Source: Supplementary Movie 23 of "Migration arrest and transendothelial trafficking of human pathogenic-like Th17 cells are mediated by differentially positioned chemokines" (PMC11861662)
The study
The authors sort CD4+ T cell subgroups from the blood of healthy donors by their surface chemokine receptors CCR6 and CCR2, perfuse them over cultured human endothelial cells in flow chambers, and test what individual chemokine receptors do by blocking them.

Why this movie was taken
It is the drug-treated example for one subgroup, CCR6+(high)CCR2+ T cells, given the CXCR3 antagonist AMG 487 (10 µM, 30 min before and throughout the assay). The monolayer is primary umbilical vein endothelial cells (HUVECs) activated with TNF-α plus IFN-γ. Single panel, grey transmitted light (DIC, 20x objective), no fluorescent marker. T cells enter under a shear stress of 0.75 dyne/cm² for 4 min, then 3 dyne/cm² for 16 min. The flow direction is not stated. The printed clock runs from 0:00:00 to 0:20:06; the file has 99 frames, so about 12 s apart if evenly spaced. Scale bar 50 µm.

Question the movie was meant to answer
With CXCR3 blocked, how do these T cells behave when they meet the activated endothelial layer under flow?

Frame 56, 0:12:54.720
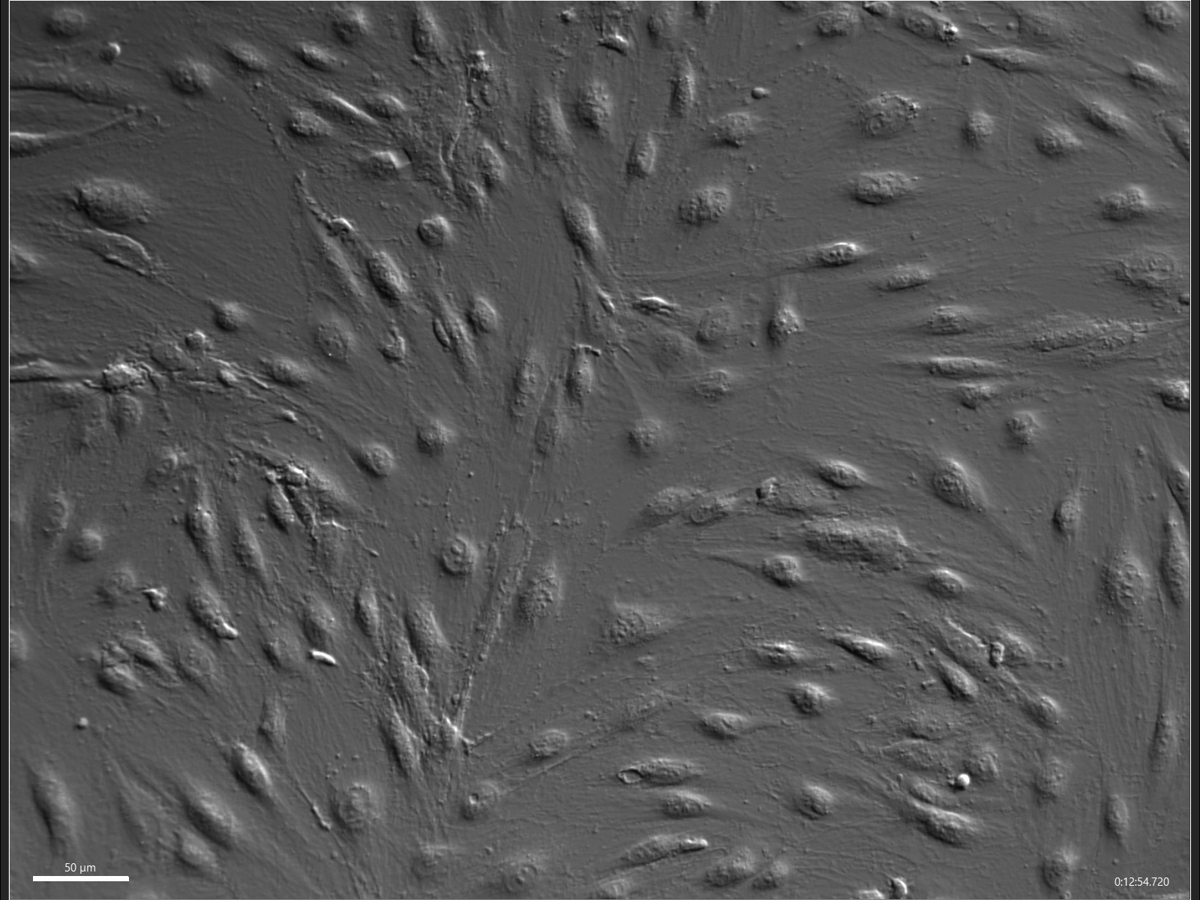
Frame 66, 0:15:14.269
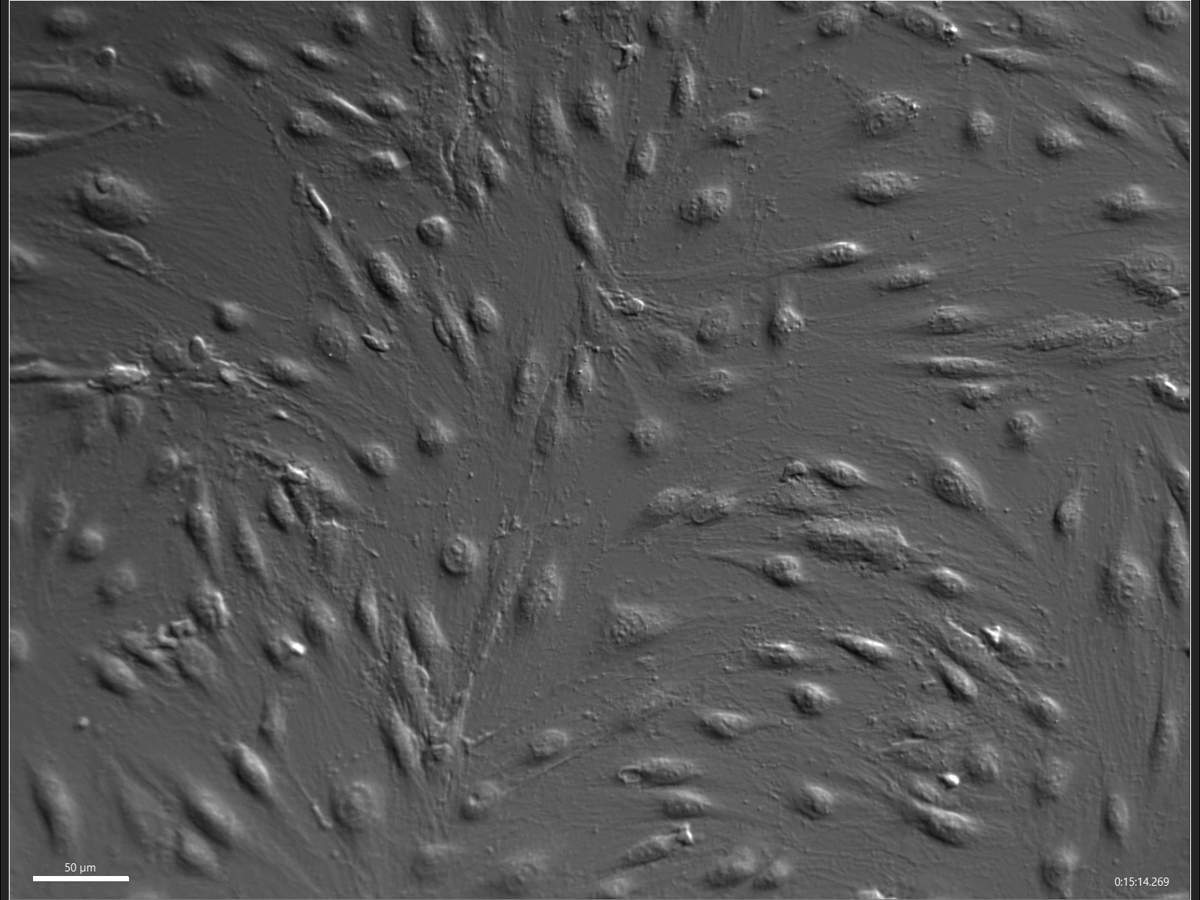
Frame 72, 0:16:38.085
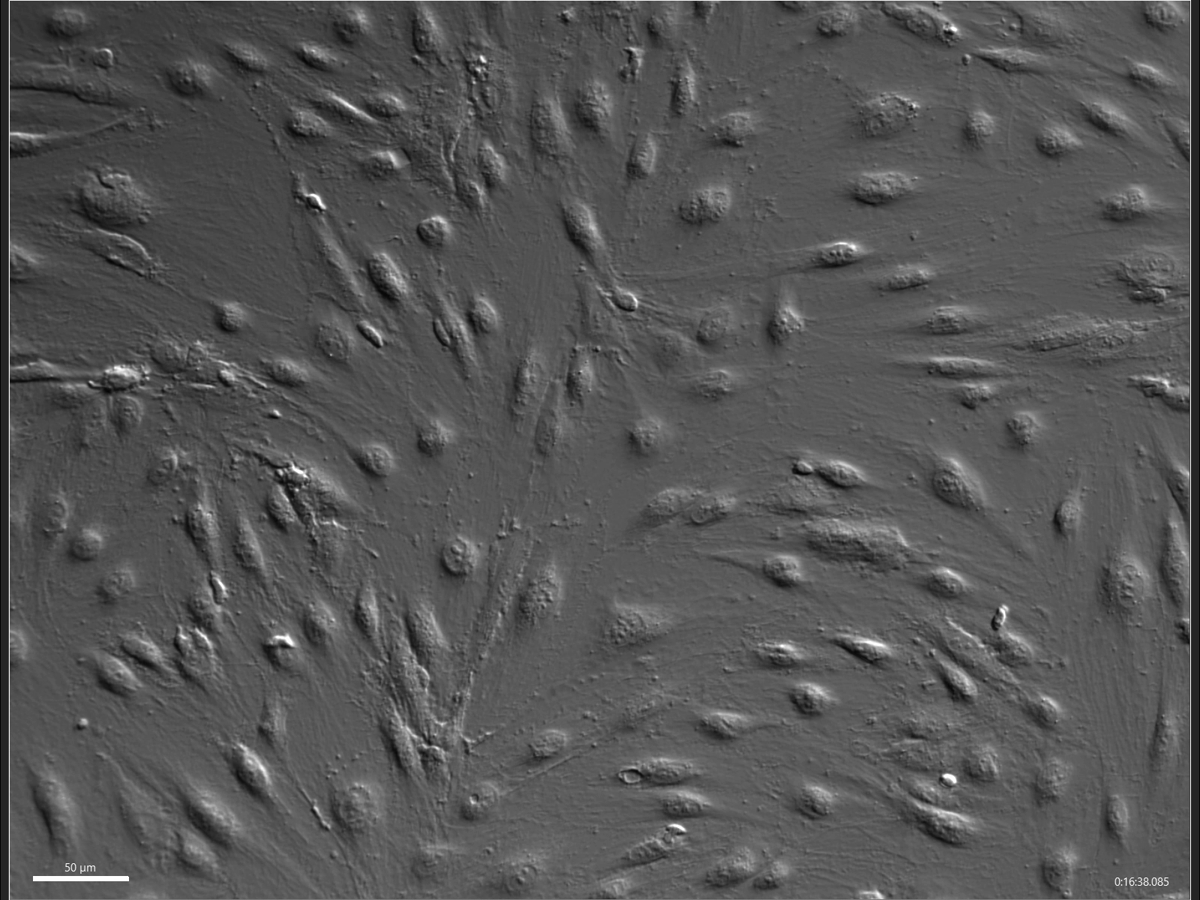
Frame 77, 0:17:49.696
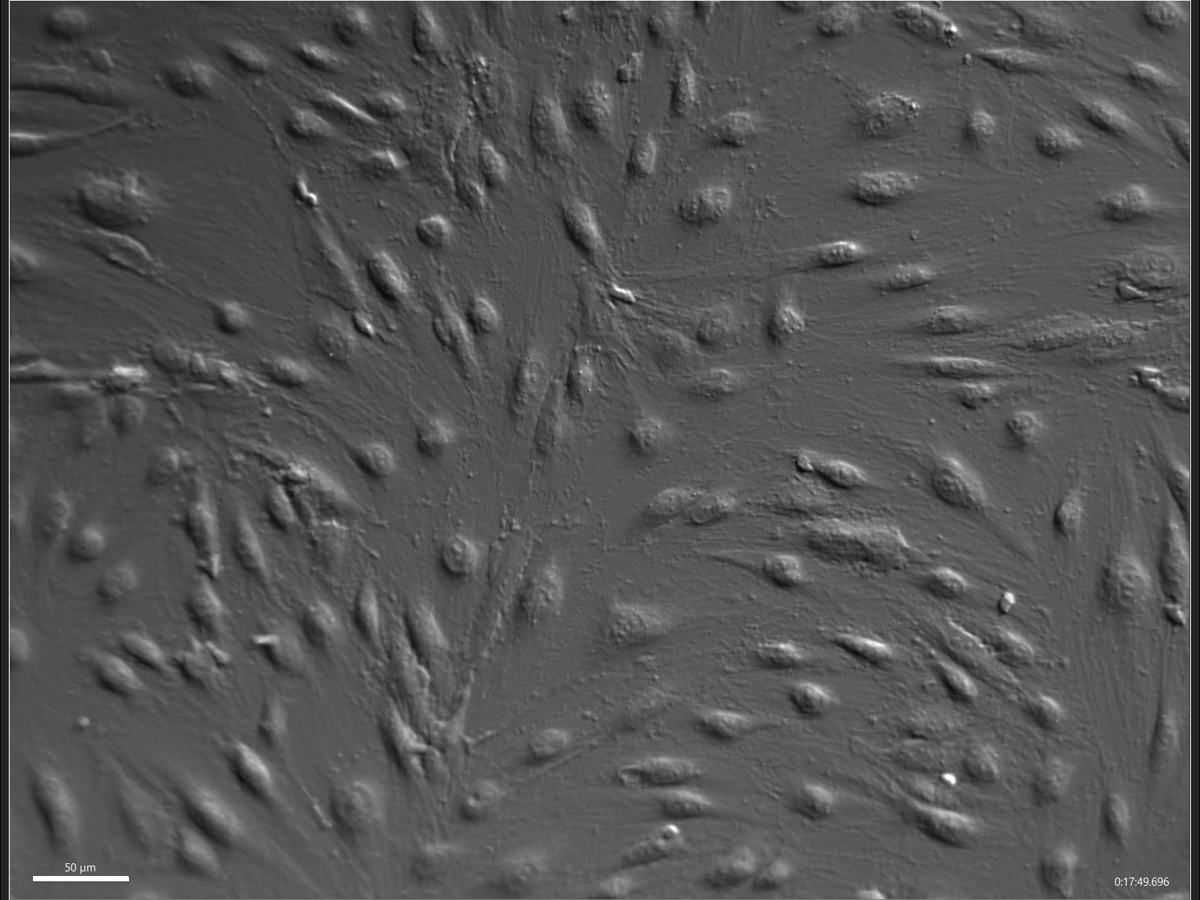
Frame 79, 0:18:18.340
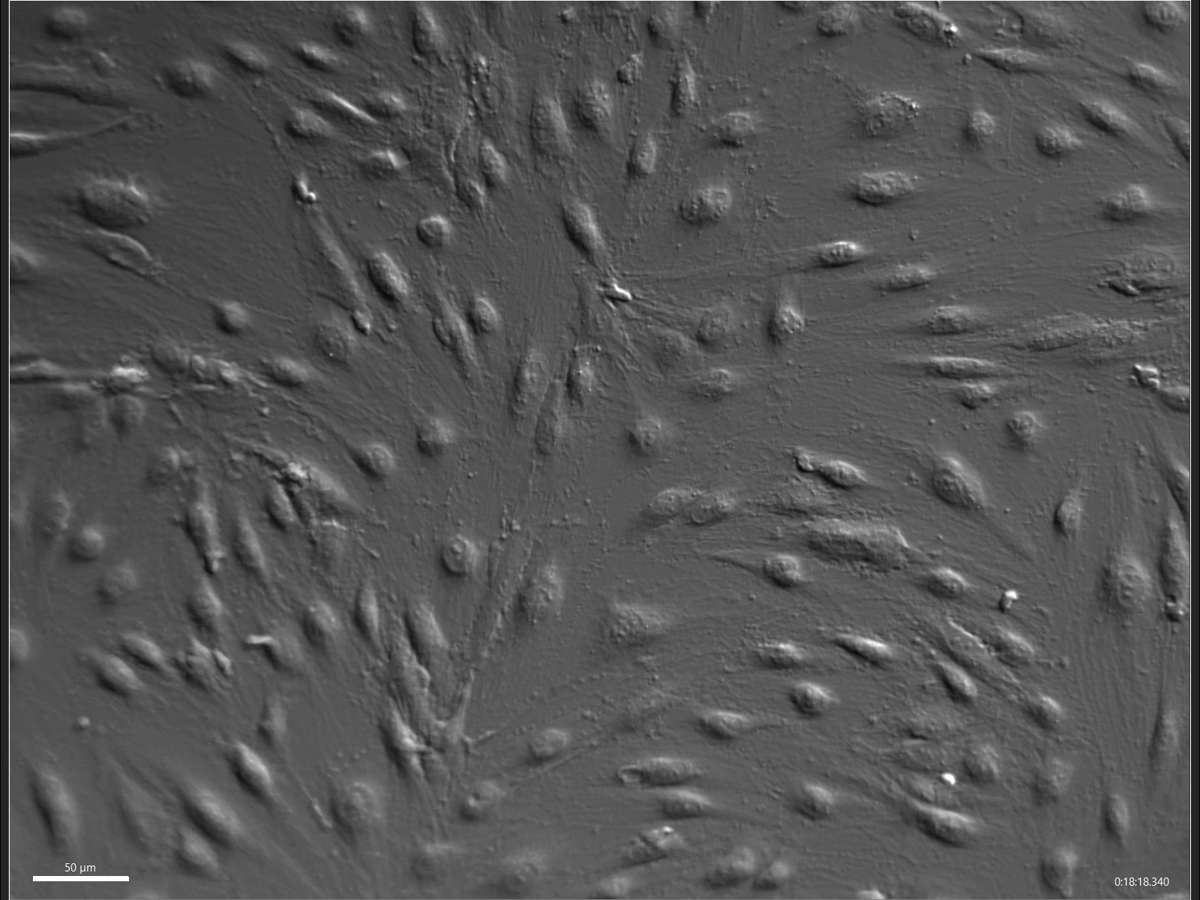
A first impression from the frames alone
Several T cells from separate starting points meet in a file, and two end as one low wavy outline on a single HUVEC nucleus. An irregular cell moving right, the sinuous cell from above and a sharp-edged body emerging from the lower-left nuclei approach each other by frames 62-66 and form a chain of bodies. The chain disperses by frame 71, but at least two bodies sit together on the same nucleus, stretch into bars by frame 80 and share one low, wavy outline by frames 85-99. With about twenty T cells in a large field, this may be more than chance. Possible explanations are a local exit hotspot, chemokine-rich or ICAM-1-rich HUVECs, T-cell to T-cell contact, or a second cell following a route opened by the first. Repeated use of the same exit site is known for leukocytes in other work. Here the shared destination is seen, but the cause is inferred.

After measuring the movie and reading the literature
Crawling T cells meet at one endothelial nucleus
In one movie, three T cells that landed apart crawled into a short line and two of them stayed at one blood-vessel-lining cell nucleus for about four minutes, but a two-cell meeting like this is no more frequent than chance predicts and similar pairings occur without the drug.

Limits first. Two tests did not favour a simple story: the line of three is nominally rare under one of three null models, and the brightness test for crossing proved unspecific. Tests that need labels (membrane contact, junctions, ICAM-1) cannot be run on this movie.

The event is real but smaller than described. Three of 20 tracked T cells can be followed from separate places in the lower left. A and C were 63 µm apart at frame 30, and B lay 110 µm from A. They form a short line at frames 65-68; then B leaves upward. A and C stay at the rim of one HUVEC nucleus for about 4 minutes. They are two separate bars at frames 80-82 and then read as one wavy ridge. The clock shows that frames 86-99 last only 9.3 s, so the shared outline over frames 85-99 is about 22 s of film. DIC cannot say whether the ridge is two cells, one cell or a raised nuclear edge.

Is it more than chance? For pairs, no: one new close pair against 0.83-1.13 expected, and one dwelling pair against 0.38-1.0. The line of three gives p 0.026, 0.14 or 0.24 depending on the null, and was picked after viewing.

Is it an exit hotspot? This is not supported. A and C lose bright relief about 50 µm apart, before meeting. The authors score crossing by stepwise darkening. But both cells brighten again and keep dark shadow, and the same rule flags 12 of 20 tracks. Earlier work uses loss of shadow as the sign of crossing. So whether A and C were above or below the layer when they met is open, and my separate-crossing argument is only suggestive.

Does it need the drug? No. One similar pairing appears in untreated Movie 5 and one in untreated Movie 19. Movie 15 could not be scored, and rates were not compared.

The paper counts rolling, arrest and TEM per field; I found no mention of meetings in the text, Figs 4, 5 and 8, or the supplements offered. The nearest opened paper describes several T cells on one track under endothelium, steered by focal adhesions and nuclei. A companion study reports smooth passage around control nuclei. What is left as new is one two-cell stay of about 4 minutes at a nucleus. What was seen is an encounter; its cause was not tested. The best reading is an ordinary meeting of crawling cells.

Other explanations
1) Local exit hotspot or one shared gap (about 8%). For: hotspots are known for neutrophils. Against: A and C first lose brightness about 50 µm apart, minutes before they meet; weakened because that darkening is reversible and unspecific. Needs a junction label.
2) Follower uses a path opened by a leader (about 8%). For: multiple T cells on the same track under endothelium is described. Against: A and C arrive from different directions; not excluded for the last ~20 µm.
3) T-cell to T-cell adhesion (about 7%). For: 12-13 µm centre distance, ~4 min together. Against: B leaves; dwelling pairs are at the null rate. Needs a membrane label.
4) Drift, focus or splicing makes the event (about 2%): drift at most 0.2 px; the close-spaced end frames only inflate the apparent duration.
Separate question, final outline only: one cell or a nuclear ridge rather than two cells, about 30%. For: C's body loses definition at f80-82 as the upper bar appears. Against: two bodies followed to f82.

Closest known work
Nearest: PMC5810271 (opened). Mouse T blasts crawl flattened beneath bEnd.3 endothelium under flow; several cells followed the same tracks, and tracks are set by focal adhesions and nuclei. Same: T cells sharing routes near nuclei under flow. Differs: mouse cells; no two-cell stop at one nucleus in the passages read.
PMC4800500 (opened): most T cells under control endothelium pass smoothly around nuclei; contacts lengthen after lamin A/C knockdown. Differs: here one pair stays ~4 min on unmodified HUVECs, level (above or below) uncertain.
PMC9827561 (opened): neutrophil hotspots on TNF-treated HUVECs, ICAM-1 dependent, tested by nearest-neighbour distance against random spots. Differs: crossing sites, neutrophils.
PMC8437435, PMC10503216 (abstract openings only): neutrophil hotspots.
Left as new: one ~4 min two-cell stay at a nucleus, human CD4 T cells, n = 1 in this movie.

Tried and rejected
Automatic detection by temporal-median difference gave 52-161 objects per frame because HUVEC granules and nuclei move; tracks were placed by hand with short-lag difference contours. A first randomisation with 22 tracks agreed with the tightened one. Brightness as a test of crossing: peak brightness was contaminated by neighbours; the bright-pixel count was then applied to all 20 tracks and proved unspecific (12 of 20 flagged, some reversing), so the claim that A and C crossed separately was downgraded. The shadow count did not support crossing. Movie 15 was opened as a low-TEM control and could not be counted. Searches for paired or following T cells found nothing closer.

